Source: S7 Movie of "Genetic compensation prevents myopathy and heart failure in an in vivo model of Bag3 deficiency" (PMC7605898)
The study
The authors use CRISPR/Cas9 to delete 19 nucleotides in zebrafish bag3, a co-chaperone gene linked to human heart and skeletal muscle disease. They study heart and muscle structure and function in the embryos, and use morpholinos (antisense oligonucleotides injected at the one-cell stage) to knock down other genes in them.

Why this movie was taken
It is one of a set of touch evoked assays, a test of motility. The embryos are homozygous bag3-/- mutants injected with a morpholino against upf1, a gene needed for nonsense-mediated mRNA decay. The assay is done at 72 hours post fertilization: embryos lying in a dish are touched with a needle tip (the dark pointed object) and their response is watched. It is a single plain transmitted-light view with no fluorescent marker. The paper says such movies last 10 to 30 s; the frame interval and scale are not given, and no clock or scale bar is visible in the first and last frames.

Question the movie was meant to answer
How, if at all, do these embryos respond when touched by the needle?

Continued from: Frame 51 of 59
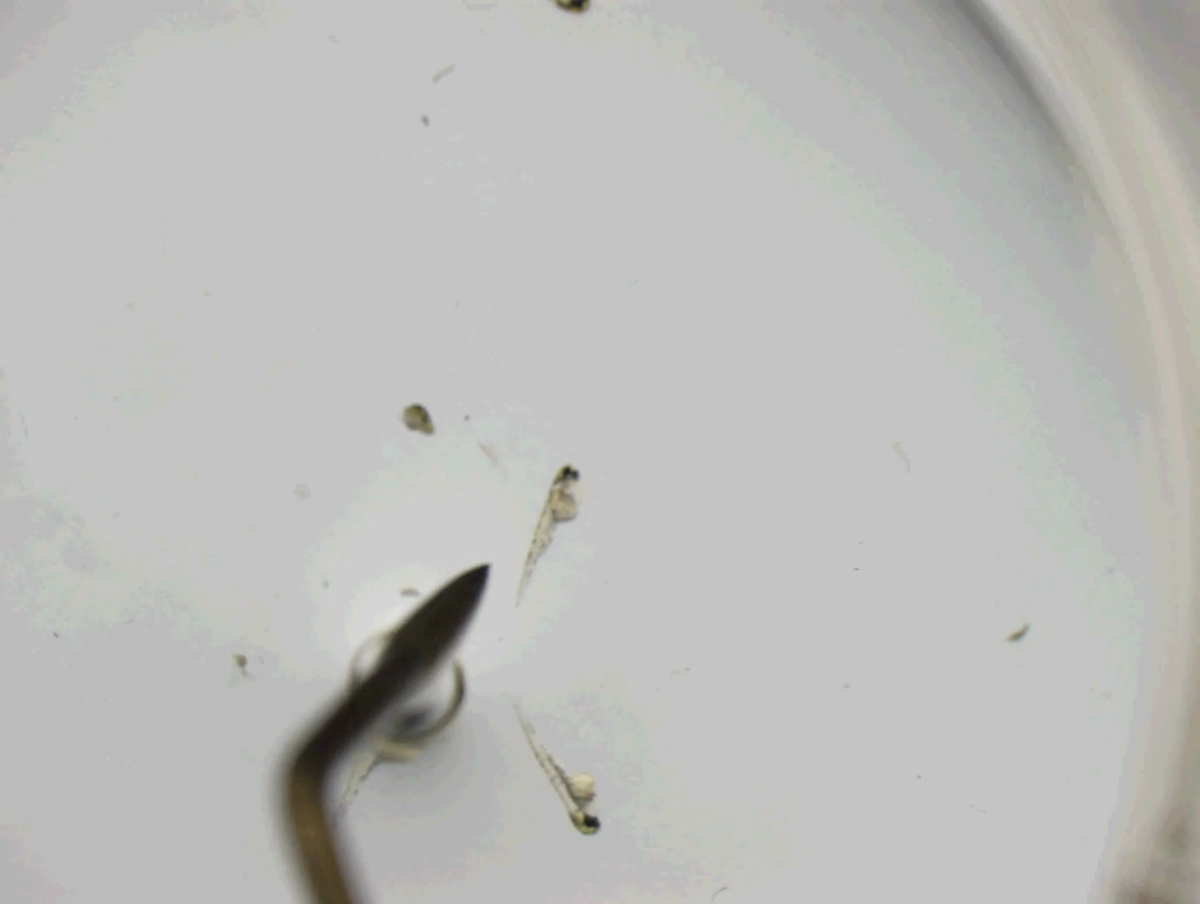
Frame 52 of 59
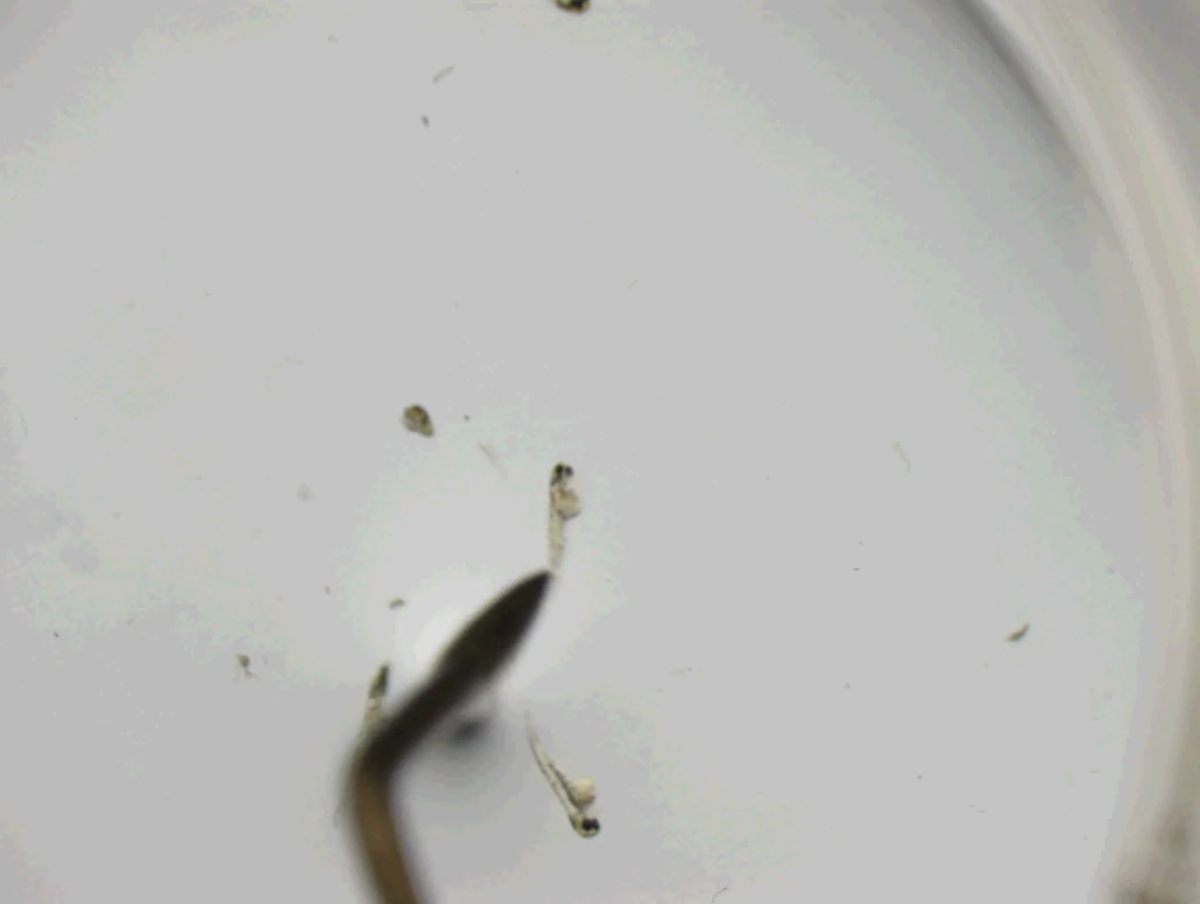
The needle now tests the fish just ahead of its tip, and that fish has not yet escaped. Its tail swings aside in the direction the tip advances, while its head shifts slightly the opposite way and its trunk stays almost straight. The fish therefore pivots roughly about its yolk, as a body would if its tail were pushed, rather than making a C-bend. Both eyes now show more clearly, so it probably also rolled a little. The tip meets or overlaps the tail only in this frame, so the skin's sensory neurons may have been excited too recently for the muscle response to be recorded.

The fish under the shaft now shows its head and front trunk in a nearly straight line on the far side of the needle, and the pale arcs are gone. This supports refraction rather than a hidden coil. The third fish keeps its head almost still while its tail end shifts slightly and looks more curved, probably through water drag or refraction.

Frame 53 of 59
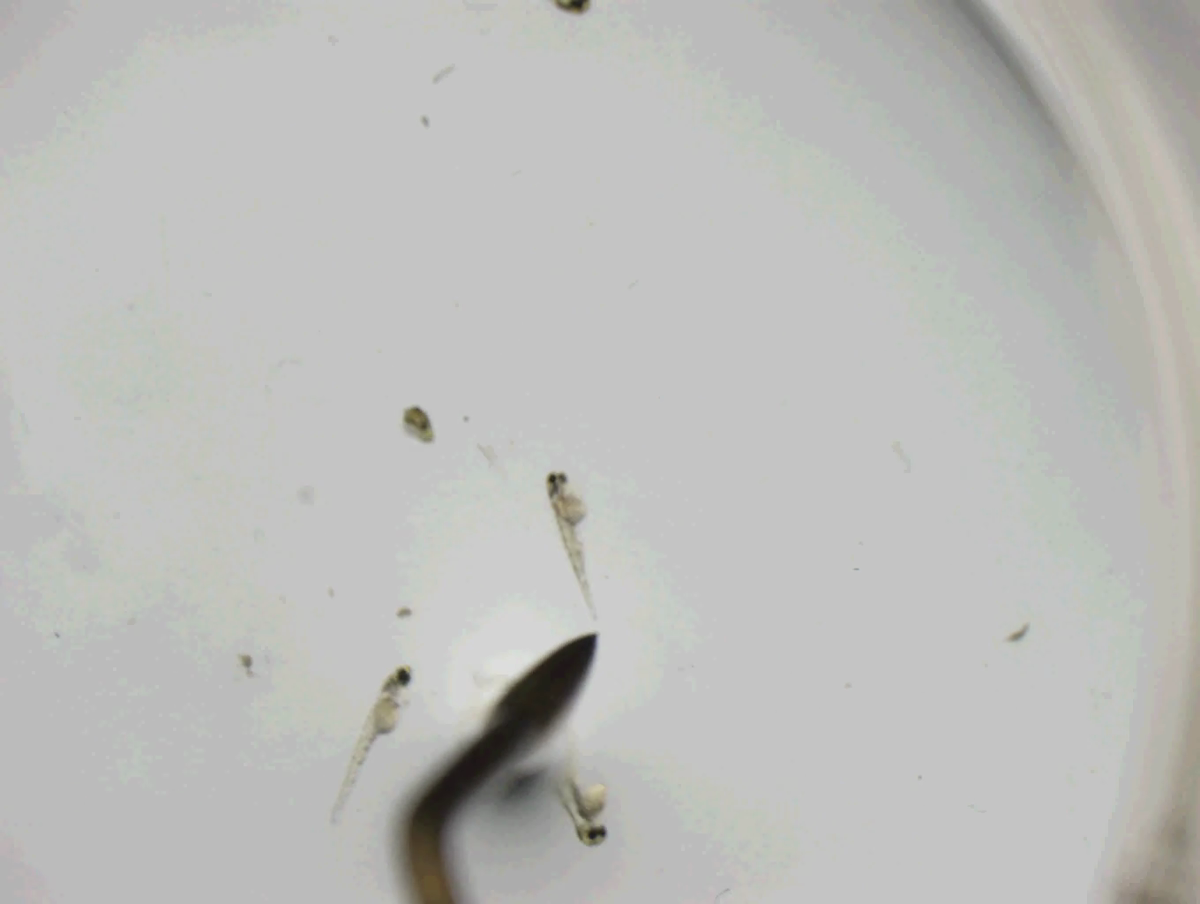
The fish whose tail was tested at frame 52 does not escape: one frame later it has neither made a C-bend nor swum away. Its tail keeps swinging the same way, following the needle tip as that moves sideways and draws off, while its head shifts slightly the other way and its trunk stays straight. Over the two frames the body has turned about 35 degrees around its yolk, so water drawn along by the needle, or brief adhesion to it, probably pivoted it. A contraction shorter than the frame interval could be missed, but any force it produced did not carry the fish away. Weak fast muscle fits this, as do poor touch sensing and poor motor drive.

The fish that lay under the shaft is now uncovered and almost straight from head to tail tip, which rules out a sustained coil hidden there and confirms that the pale arcs were refraction. The third fish keeps its head and yolk nearly still, and its tail looks displaced and pale only beside the shaft, so refraction or drag is likelier than a bend.

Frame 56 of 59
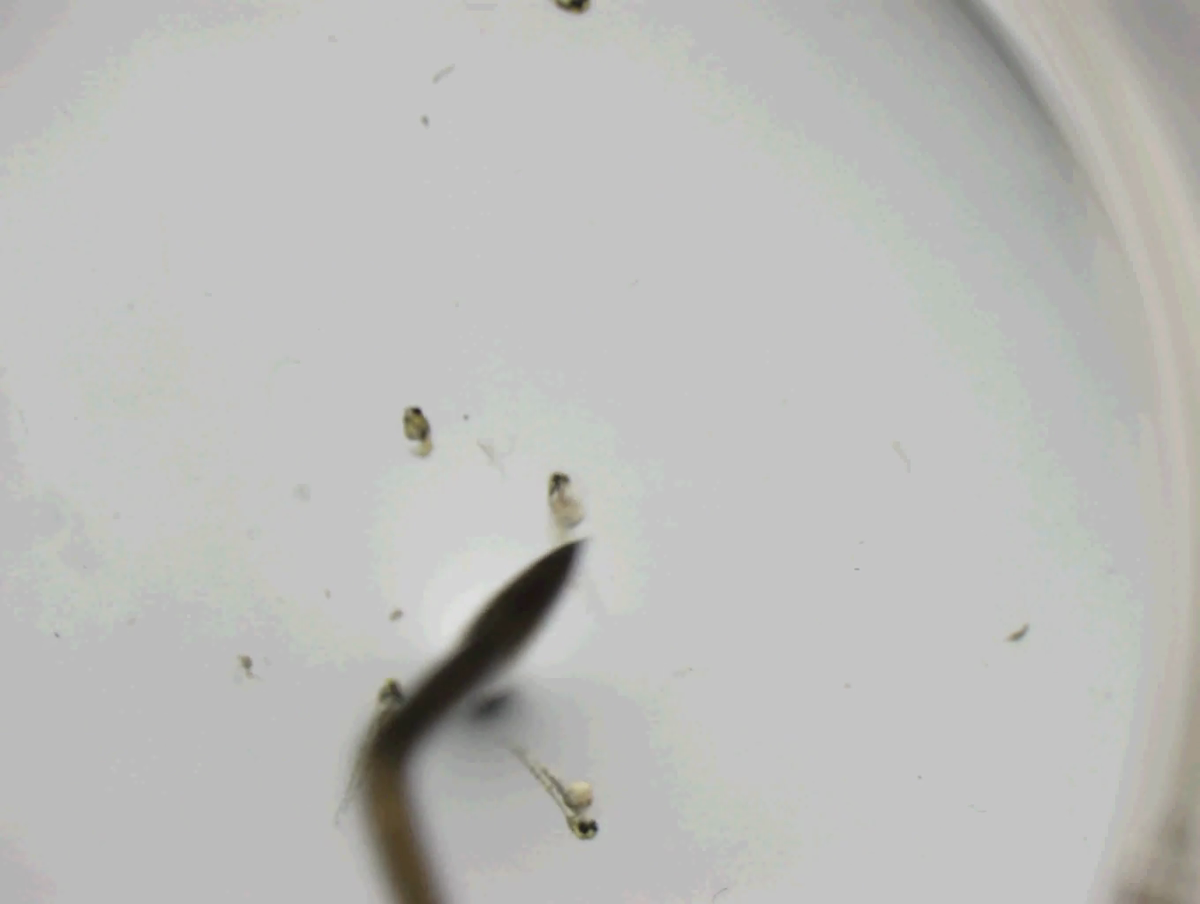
The fish ahead of the needle tip still does not escape, so the failure noted at frame 53 now spans several more frames. Its head, yolk and visible trunk hold almost still through frame 55, while the shaft comes to lie over its tail end. At frame 56 the needle sweeps back across the trunk and hides the tail, and the head turns only slightly. A touch response to this sweep may not have been recorded yet, and a bend under the needle cannot be excluded.

The fish whose tail looked displaced beside the shaft is nearly straight by frame 56, which argues against a sustained contraction. Its apparent swing probably combined refraction and drag. The fish now partly under the shaft stays extended.

The foreshortened fish tips over without moving off: dark eyes come into view at one end and a pale part, probably trunk or tail, emerges at the other. Its visible length grows by about a third from frame 53 to frame 56. It is probably tilting, either passively in moving water or through weak muscle activity; no swimming follows.

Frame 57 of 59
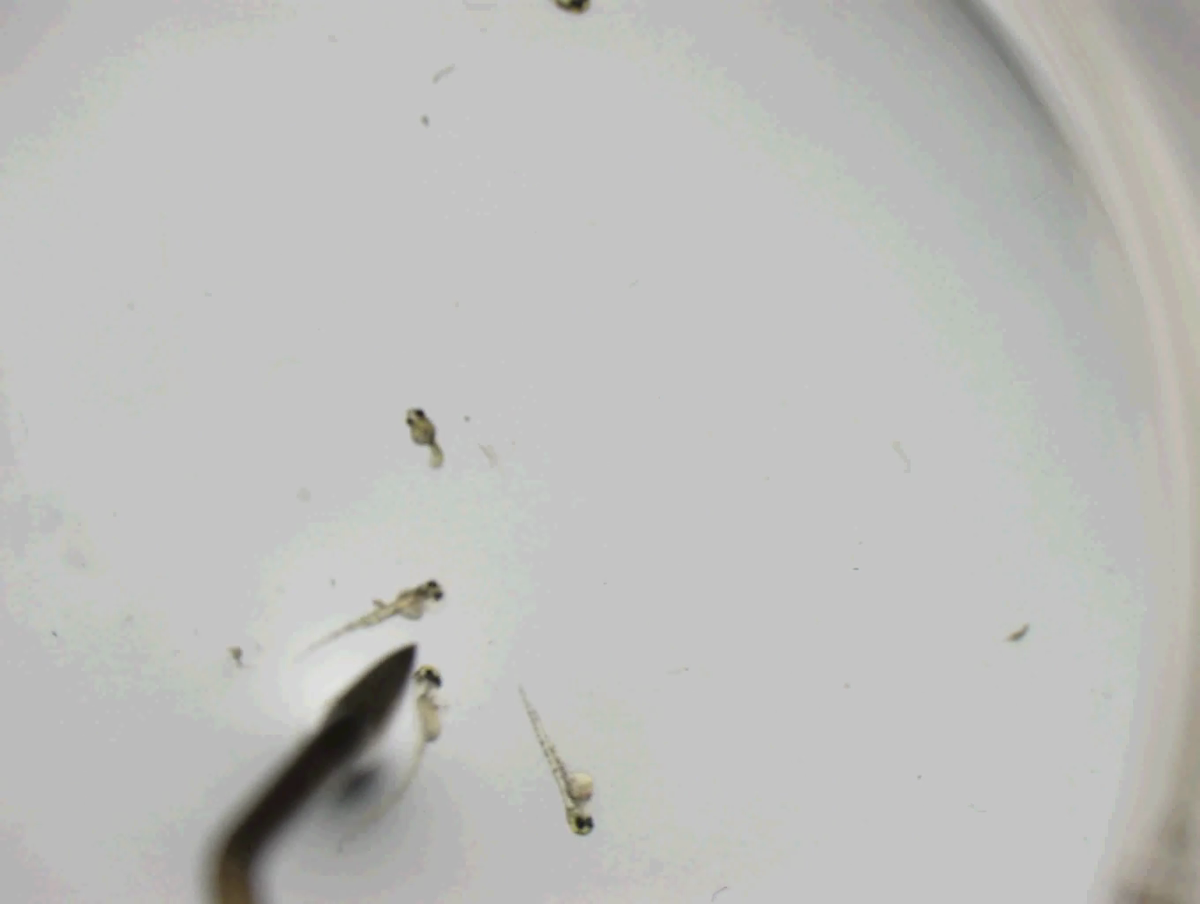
The fish ahead of the needle has probably been towed rather than escaping. It leaves its place and reappears, most likely as the fish now beside the needle, somewhat more than a body length away along the needle's sweep. Its nearly straight tail points the way the tip travelled while its head trails, as when a tail is caught or drawn along by water. An escaping fish would usually lead with its head after a C-bend, though a contraction missed between frames cannot be excluded.

The fish formerly under the shaft is uncovered close to where it was, its tail gently curved and its head shifted only slightly, so this is not clear evidence of contraction. The fish with the bulky yolk keeps its head in place; its tail looks longer and straighter now that the shaft is gone, probably through less refraction and drag.

The foreshortened fish now shows both eyes at one end and a narrow trunk or tail behind its yolk at the other. It keeps emerging as the fish tilts or slowly uncurls, passively or by weak muscle action.

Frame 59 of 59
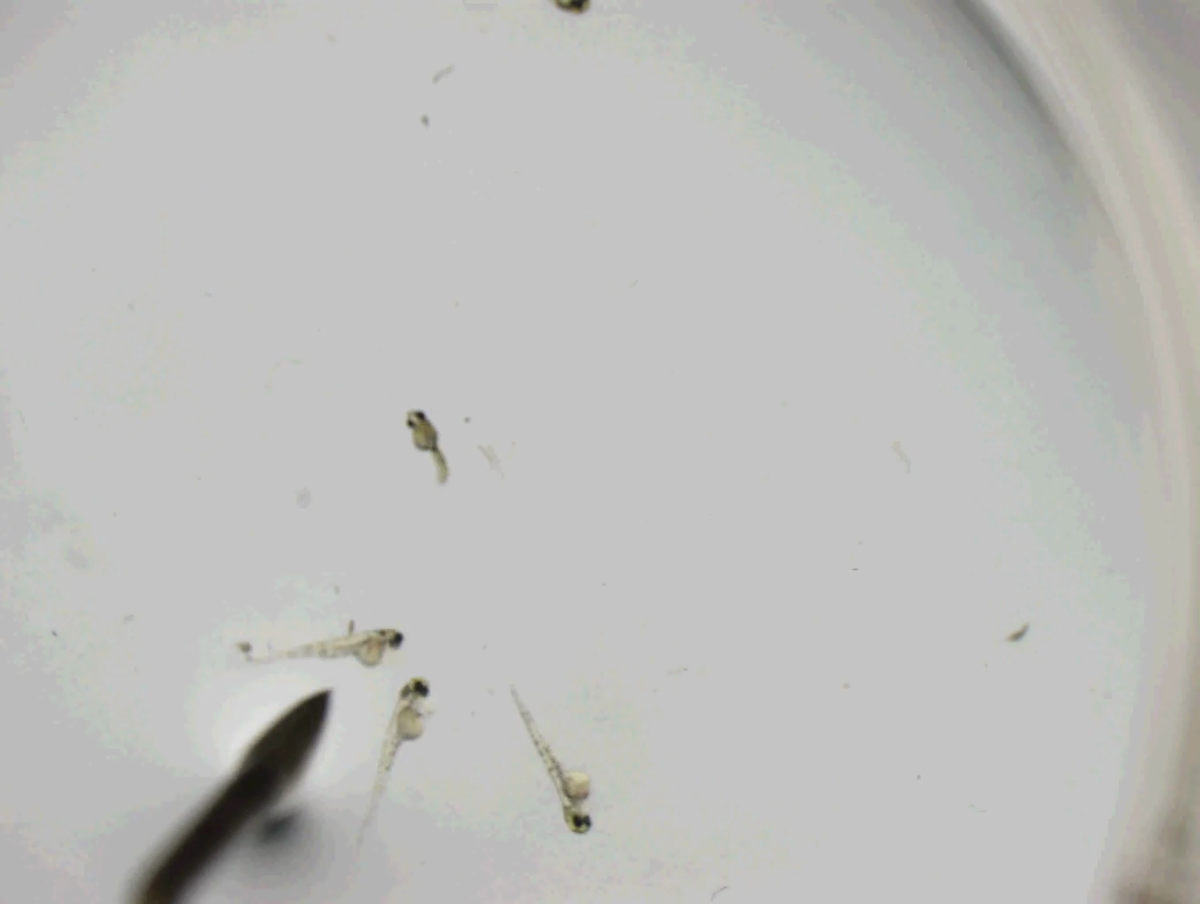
The last fish tested ends the assay without an escape. As the needle withdraws, the fish shifts after it by about 0.4 body length and turns, its trunk staying nearly straight, and it rolls from showing both eyes to lying on its side with its yolk in profile. Swimming would carry it head-first, so drag probably moved it, perhaps with some refraction. The neighbour's arched tail straightens once the shaft leaves while its head barely shifts, so that arc was no sustained contraction. The foreshortened fish shows a longer tail with its head in place, probably levelling out or relaxing a curl.

Across the movie, I could identify clear active responses in two fish: one brief burst of half a body length and one swim of about 2.5. Most other contacts only pushed or dragged the body. Such uneven responses fit impaired fast muscle, as expected if losing Upf1 removes compensation for Bag3, but poor sensing or motor drive would look similar. In the study's control movie, some bag3+/+ or bag3+/- embryos given the same morpholino swim out of view within a few frames, so Upf1 loss alone need not abolish escape. Linking the weakness to lost compensation would still require uninjected bag3-/- mutants tested in the same way and a measure of the compensating genes.

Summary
In larval zebrafish, touch on the skin excites sensory neurons. Hindbrain and spinal circuits then drive fast trunk muscle, producing a sharp bend followed by swimming. Bag3 helps maintain the loaded Z-discs of that muscle, and losing Upf1 may remove compensation for its absence.

Four bag3-/- upf1 morphants were tested. The straight-bodied fish only pivoted about its yolk when its tail was pushed or dragged (frames 3–21 and 52–53). The gently curved fish bent into a hook at frame 25, opened it and turned away by frame 26, but stopped about half a body length away by frame 28. The fish that had lain with its tail under the shaft turned at frame 38 and came to rest by frame 43 about 2.5 body lengths from where it had lain. Its neighbour did not swim despite repeated needle overlap (frames 30–48). Near the end the straight-bodied fish was probably towed tail-first (frames 57–59). The pale arcs around the needle were refraction, not body bends.

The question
These embryos respond weakly and unevenly, and the movie answers the question partly. Two of the four show convincing active responses: a short burst (frames 25–28) and a longer swim (frames 38–43). At least these two can therefore sense the stimulus, drive motor neurons and contract trunk muscle. The other two show no clear escape: one despite tail contact at frames 15–21 and 52–53, the other despite probable contact at frames 30–34 and 45–48. Contact is sometimes hidden, and a brief twitch between frames could be missed. In the study's control movie, some bag3+/+ or bag3+/- embryos with the same morpholino swim out of view within a few frames, so the morpholino alone need not abolish escape. Four fish cannot show how common each outcome is, and the movie cannot separate weak muscle from poor sensing or motor drive, nor show that lost compensation is the cause.

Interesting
1. The fish differ sharply: one swims while its neighbour fails repeatedly. This could reflect unequal morpholino dose, muscle damage or contact (moderate confidence in the difference, low in its cause). High-speed filming with calibrated touch, then upf1 knockdown and muscle birefringence scored in each fish, would test it. Direct electrical stimulation of muscle would separate muscle failure from neural failure.

2. The fish that made the burst stays foreshortened, showing only about a quarter of a body length until frame 52, then tips over in place and shows more than half by frame 59, its tail emerging on the side opposite to where it first projected. It may have stood nearly upright and tipped through poor balance or moving water, or been slow to relax a contraction (low confidence). Simultaneous side and top views, muscle calcium imaging and balance tests could distinguish these.

3. Upf1 loss may do more than remove compensation. Extensive cell death is reported in upf1 morphants (PMC7310861), and in leg1 mutants compensation needed Upf3a rather than Upf1 (PMC10300044). Delay or toxicity could therefore add to the weakness, although swimming by bag3+/+ or bag3+/- upf1 morphants argues that it is not the whole cause (low confidence). The bulky yolks are no guide, since uninjected controls in the same study also have rounded yolks. Measuring related bag genes, testing upf3a knockdown in bag3-/- fish and rescue with morpholino-resistant upf1 mRNA would test this.

